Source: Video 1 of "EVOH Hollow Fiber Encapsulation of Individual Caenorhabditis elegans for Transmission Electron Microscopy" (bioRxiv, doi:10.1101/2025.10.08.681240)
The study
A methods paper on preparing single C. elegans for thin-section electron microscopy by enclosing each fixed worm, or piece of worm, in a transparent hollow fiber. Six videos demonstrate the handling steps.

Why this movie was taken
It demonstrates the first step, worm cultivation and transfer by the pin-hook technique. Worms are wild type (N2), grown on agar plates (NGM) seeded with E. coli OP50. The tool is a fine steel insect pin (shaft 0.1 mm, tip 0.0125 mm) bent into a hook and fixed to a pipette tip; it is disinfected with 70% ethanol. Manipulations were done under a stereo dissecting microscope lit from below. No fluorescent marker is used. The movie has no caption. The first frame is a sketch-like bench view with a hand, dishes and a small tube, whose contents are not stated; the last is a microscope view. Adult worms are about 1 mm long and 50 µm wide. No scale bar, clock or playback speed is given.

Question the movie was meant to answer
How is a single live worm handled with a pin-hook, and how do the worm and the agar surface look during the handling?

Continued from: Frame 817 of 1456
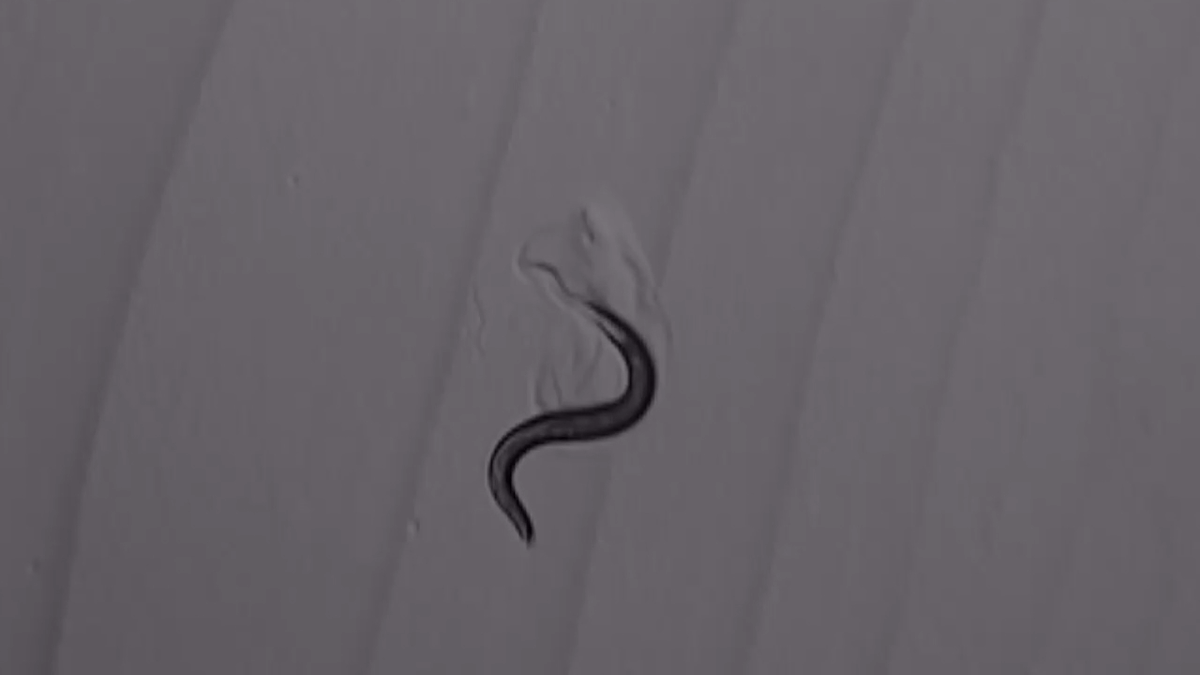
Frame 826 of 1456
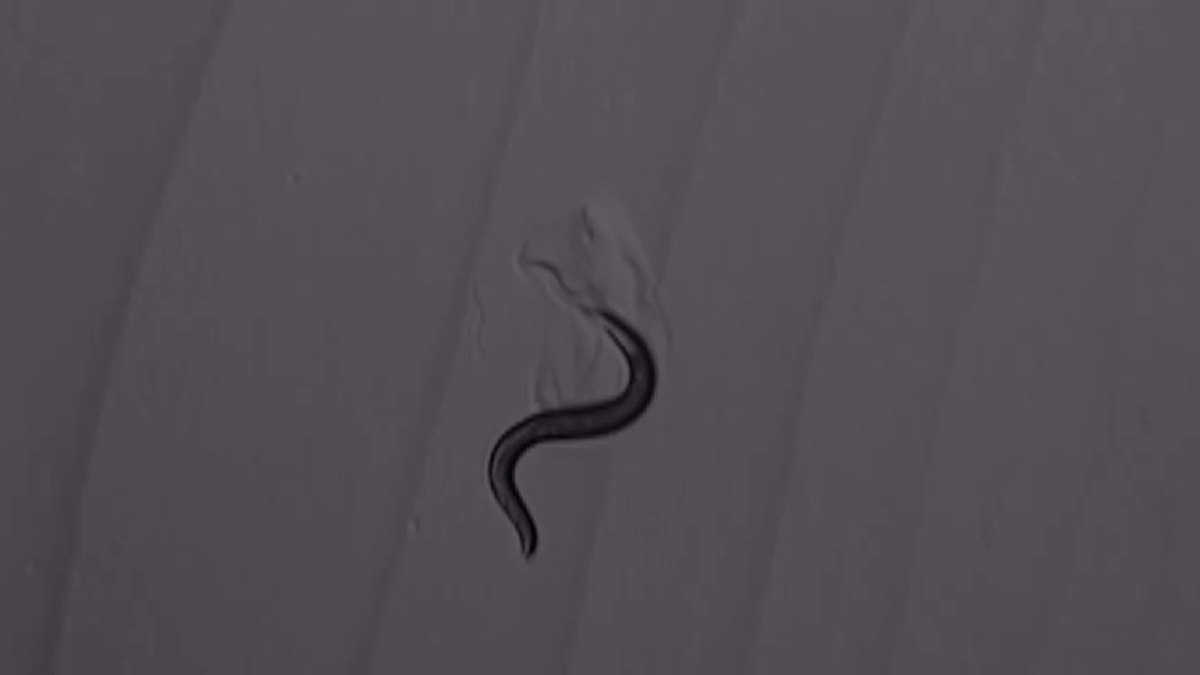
The adult keeps crawling away from its landing site with very little slip. Its leading end extends a few percent of a body length while its trailing end withdraws by a similar amount, and the large bends between them stay almost fixed on the agar. The water film and the shallow groove probably resist sideways slip more than sliding lengthwise, so muscle bending becomes thrust along the body's own path.

The leading tip also begins to turn to the other side, probably starting the next bend as muscle on one side shortens and the opposite side relaxes. The trailing end still shows the pale, pharynx-like stretch, and the leading end narrows slightly more gradually, so the worm is probably still reversing, with its tail setting the path. In other work on backward crawling, A-type motor neurons drive waves that run from tail to head, and touch to the front of the worm triggers such retreats. The handling could have done the same here, but the focus is too soft to be sure which end is the head.

The even dimming is probably another editing fade, so it says nothing about the worm's response to light.

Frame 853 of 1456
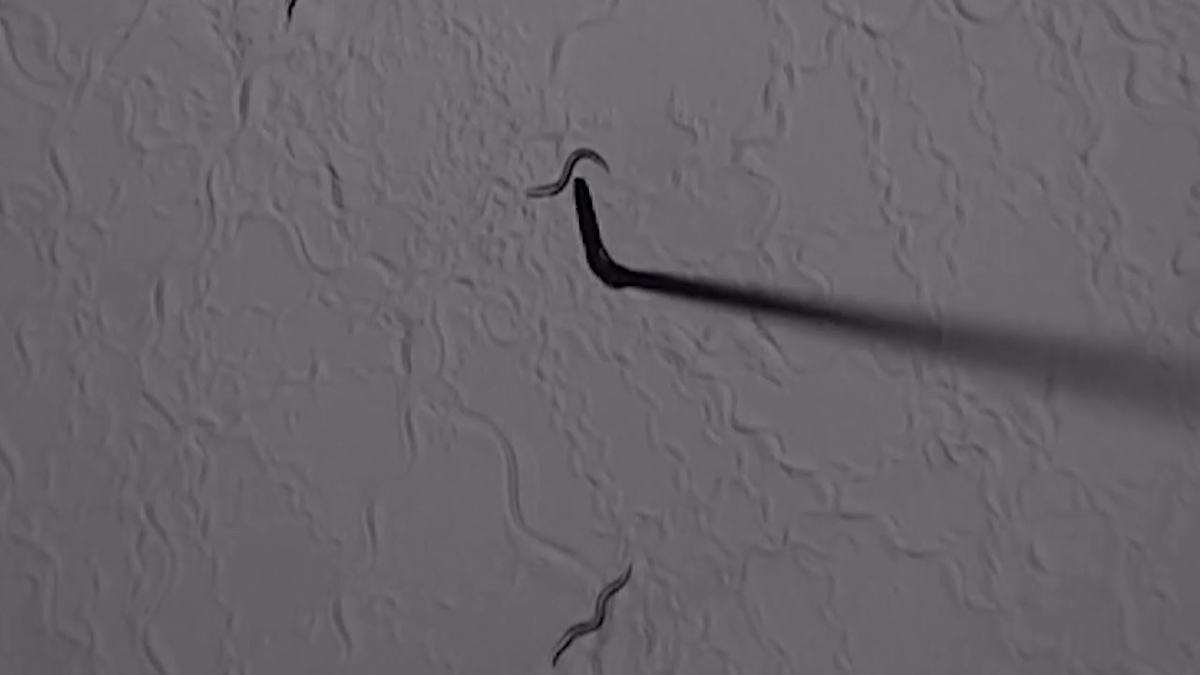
The transferred adult keeps creeping along its path through the fade, probably still tail first, its leading end advancing slightly while its bends stay almost fixed, so its coordinated crawling lasted as long as it was in view. The movie then cuts to other worms, and a much smaller, slender one now lies at the hook. It is about six pin-widths long, and with the pin as a rough ruler it is a little over a quarter of the adult's length, the size of a young larva, L1 or L2. The pin tip sits at the inner side of one of its bends, but contact and any escape response cannot be judged from one view.

A smaller worm should be harder to hook, with less body to drape over the steel and a thinner cuticle to protect it. The dense winding grooves suggest the old plate or another well-used one. Because bend length scales with body length, the tracks probably record the sizes of worms that passed: the broad, gently curving groove leading toward the second small worm looks too wide for its tight bends and may be an adult's.

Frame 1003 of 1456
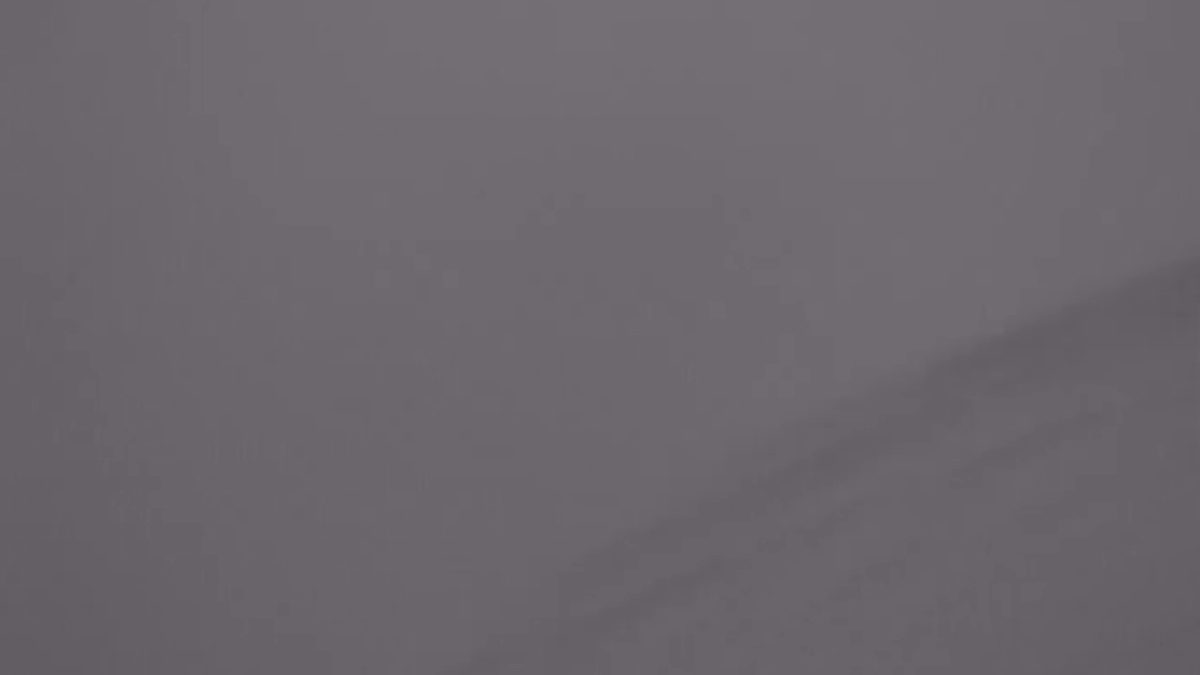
The small worm, probably a young larva, slips the first pick and several light touches before a last approach probably lifts it. The hook first slides over it with one curled end protruding; when the steel draws back, the worm is carried a short way and left on the agar beside the contact site. The tip then nudges it repeatedly, and between touches, with the steel clear, its free end changes its bend, so its muscles still work. Any touch-evoked reversal cannot be identified without knowing its head.

On the last approach the worm is drawn along the hook, within a wet-looking pocket inside the bend. As the steel slides sideways a thin end still projects beside its tip, and no clear worm remains after the pin rises, so it was probably carried off. A short dark streak left where the hook last touched keeps its place and is much shorter than the worm, so it is probably the edge of the pressed mark. Water probably helps hold the light body to the metal.

The first contact leaves a hook-sized smooth patch where old tracks are flattened; the last leaves parallel ridges. Pressed gel or lawn is likely, but shallow tearing is possible. Another worm crawls farther into view nearby. The swivel then hides the picked worm and its condition.

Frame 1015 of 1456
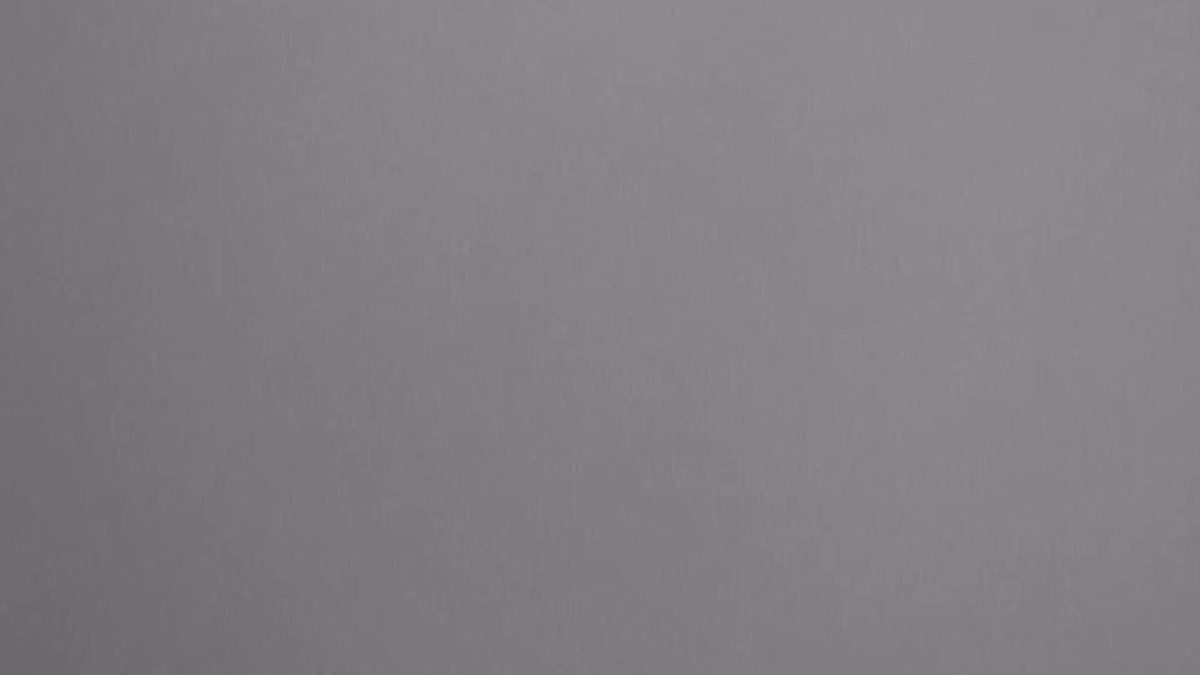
The small worm, probably a larva, is still out of view, so nothing yet shows whether it stayed on the hook or kept moving. Broad defocused dark bands sweep past and give way to a brighter, nearly even field, as in the first transfer, so plate rims are probably crossing the view again. The final field shows no worms or winding grooves, which fits the fresh plate, but it is too plain to identify a lawn.

If the larva is on the hook, it should dry faster than the adult, because halving a worm's diameter roughly doubles its surface relative to its volume. Oxygen is less of a concern, since *C. elegans* has no lungs or gills and exchanges gas by diffusion across its body.

A few blurred dark streaks crossed the view just before the rims passed. They were out of focus on a moving plate, so they cannot be matched to the sharp, steady lines of the first fresh plate, and whether those were OP50 strokes or ripples stays open.

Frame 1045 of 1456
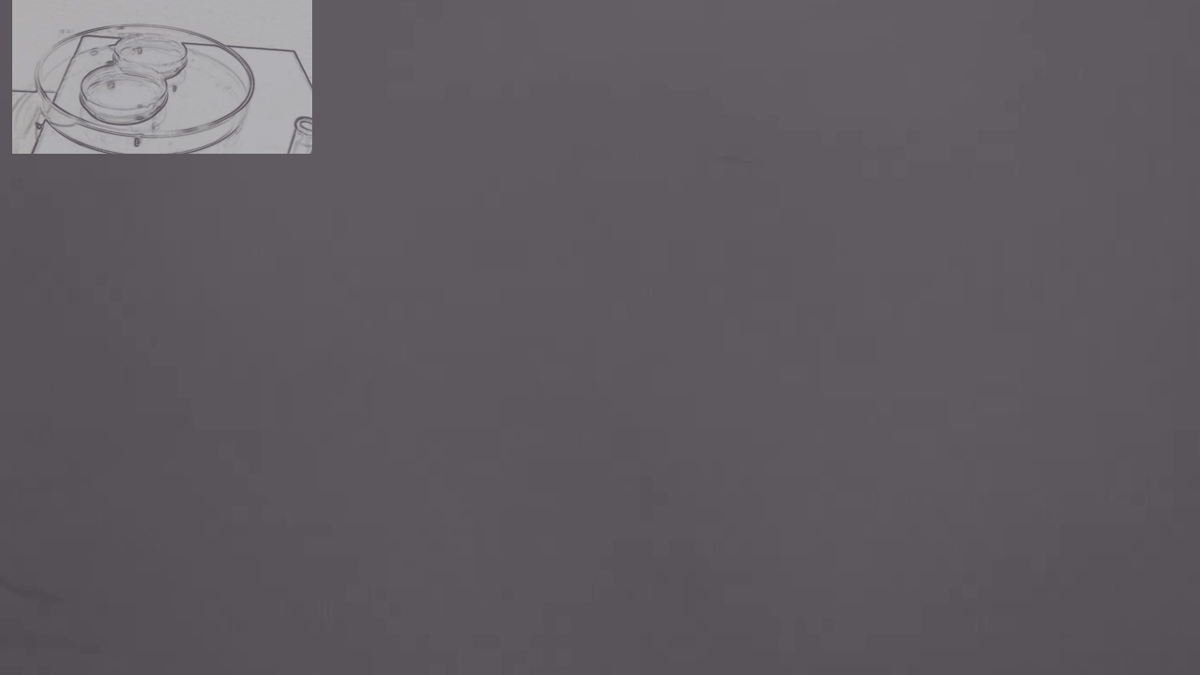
The small worm, probably a larva, remains out of view, so neither its hold on the hook nor its condition can be judged. The surface stays almost featureless, with no identifiable worm or winding groove. A few short, thin dark marks appear briefly and are gone or shifted by the next views. They are too faint to call worms, tracks or lawn. The bench inset fades in and shows both plates nearly in place, so it adds nothing about the worm; the accompanying dimming cannot be read as a stimulus to it.

If the larva is still in air, its protection is mostly the water film it carries. In other work, worms losing water to salty surroundings make glycerol through the enzyme GPDH-1, but that takes hours, probably far too slow to help during a transfer. Prompt contact with moist agar matters more, and renewed crawling would be the next useful evidence of survival.

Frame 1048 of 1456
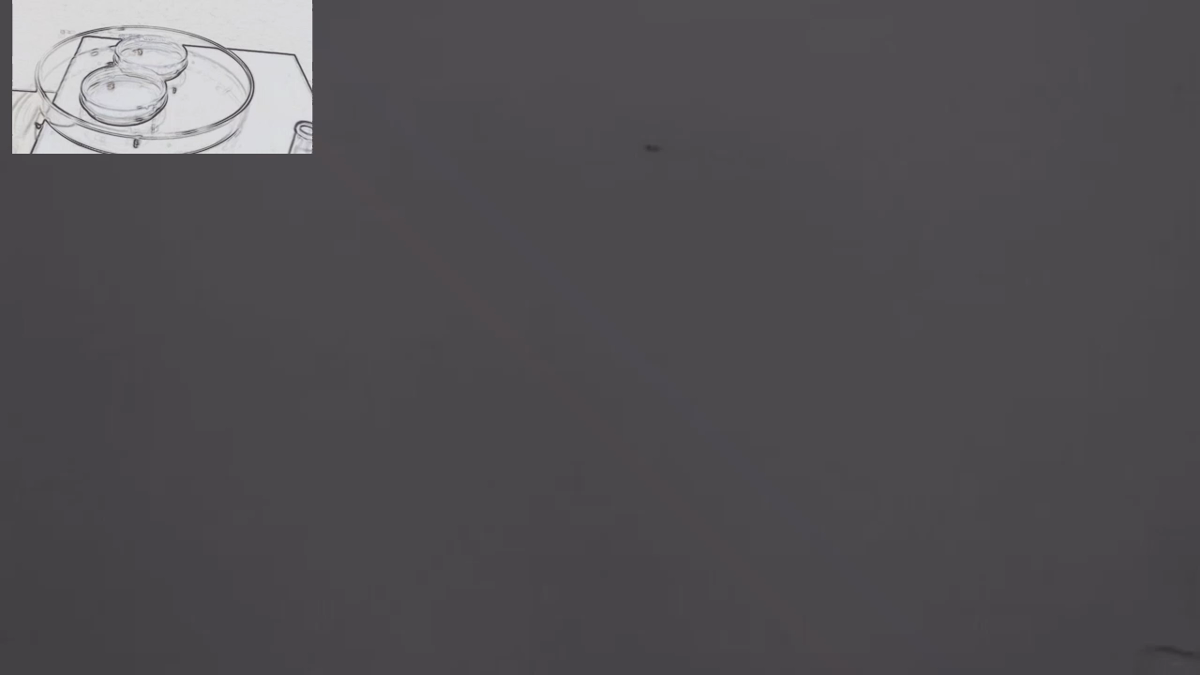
The small worm, probably a larva, still has not visibly reached the agar, so its survival remains unknown. Over these few frames the surface comes into sharper view, with one short dark mark and a thin, slightly curved one at the edge of the field. The first is too compact to show a worm's bends. The second could be part of a worm, a groove or debris; only movement, such as a bend travelling along it, would identify a live animal.

A single thin, pale straight line crosses the last view. It is unlike the row of broad, dark lines on the fresh plate during the first transfer, so it says nothing about OP50 strokes or whether food awaits the worm. The surface view darkens while the bench inset brightens, so the change cannot be taken as a light stimulus.

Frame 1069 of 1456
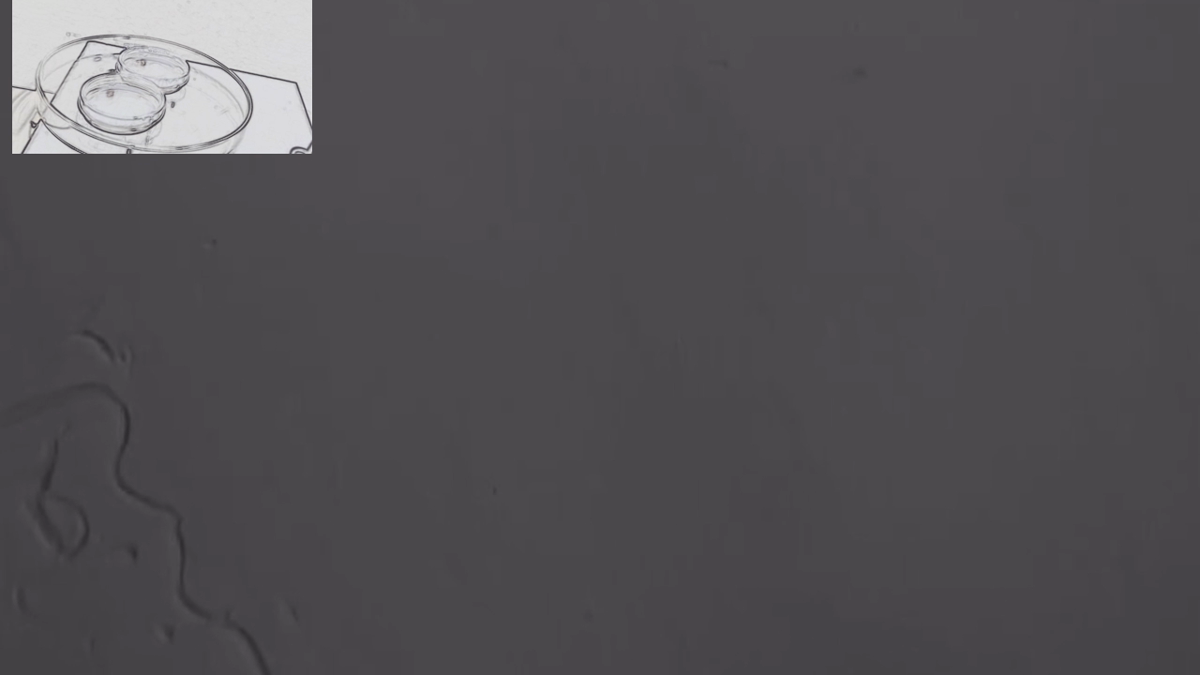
The worm, probably a larva, is still out of view, but the surface now entering the field carries a worm's trail. A single winding groove, with a looped mark and a few small pits beside it, slides in and then nearly stops. The groove keeps its shape and moves together with the other marks, so the plate is being repositioned; a crawling body would send bends along itself. The compact dark mark noted earlier shifts with the surface too, so it is probably a pit or debris.

The isolated groove on otherwise smooth agar fits the fresh plate, and may be the transferred adult's path, with the looped mark near where it was set down. If so, the adult kept crawling after it was last seen, its water film pressing each bend into the gel. The broad curve giving way to shallower bends could record a turn followed by a straighter run, but direction cannot be read from the groove. Another worm could have made it.

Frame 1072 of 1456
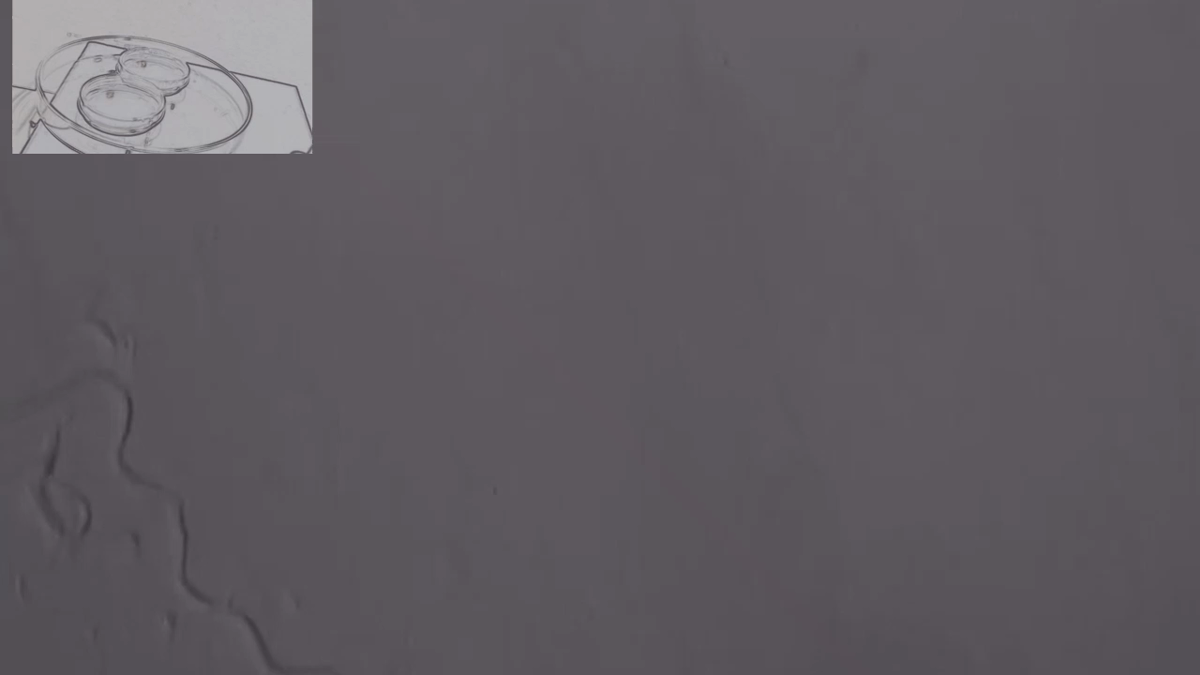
No worm has come into view over these few frames, so the picked worm, probably a larva, still cannot be judged alive or even on the hook. The winding groove, looped mark and pits all shift slightly together without changing their spacing, so the plate is still being nudged and nothing here is crawling. The shift exposes one more bend at the groove's far end, which supports reading it as a crawling trail: alternating dorsal and ventral muscle contraction would leave repeated side-to-side bends like these.

The agar keeps these marks because the gel, once pressed by a worm under its water film, probably recovers slowly. The trail therefore shows that a worm crawled here earlier, but not when, or whether it was the transferred adult. The surface brightens as the bench inset dims, another editing fade and not a light stimulus.

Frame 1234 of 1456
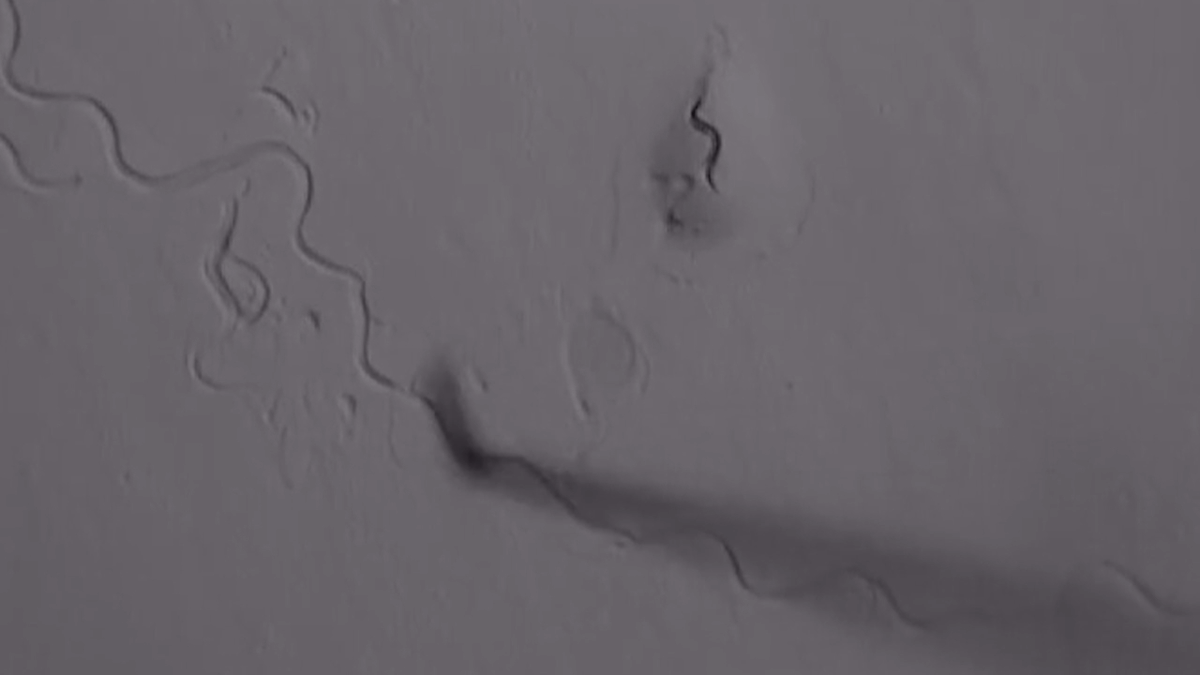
The small worm, probably a larva, has reached the fresh agar, which settles the earlier doubt about the last pick. The hook came down on bare agar with irregular lumps along its inner bend, probably the worm and wet material, and stayed pressed there for some time. A pale sinuous body emerged beside the steel, while a dark smudge spread next to it. Once the hook had gone, an S-shaped worm lay in that smudge inside a faint ring. Carried water, OP50 paste or pressed gel could make these marks; any OP50 would be a first meal. The water film probably gripped the worm more strongly than the steel did. The worm is about as long as the one picked, and shows no obvious break, but any slight posture change is too small to prove crawling.

The hook touches down again nearby, leaving a shallow oval without a worm, then rises out of focus.

The full groove now shows many regular bends, each wave about 1.2 to 1.6 times this worm's length. Because *C. elegans* crawls on firm surfaces with a wavelength shorter than its body [PMC4277086], a larger worm, probably the transferred adult, made it. The groove runs past the looped mark in both directions, with a second short trail beside it, so that mark need not be where its maker was set down.

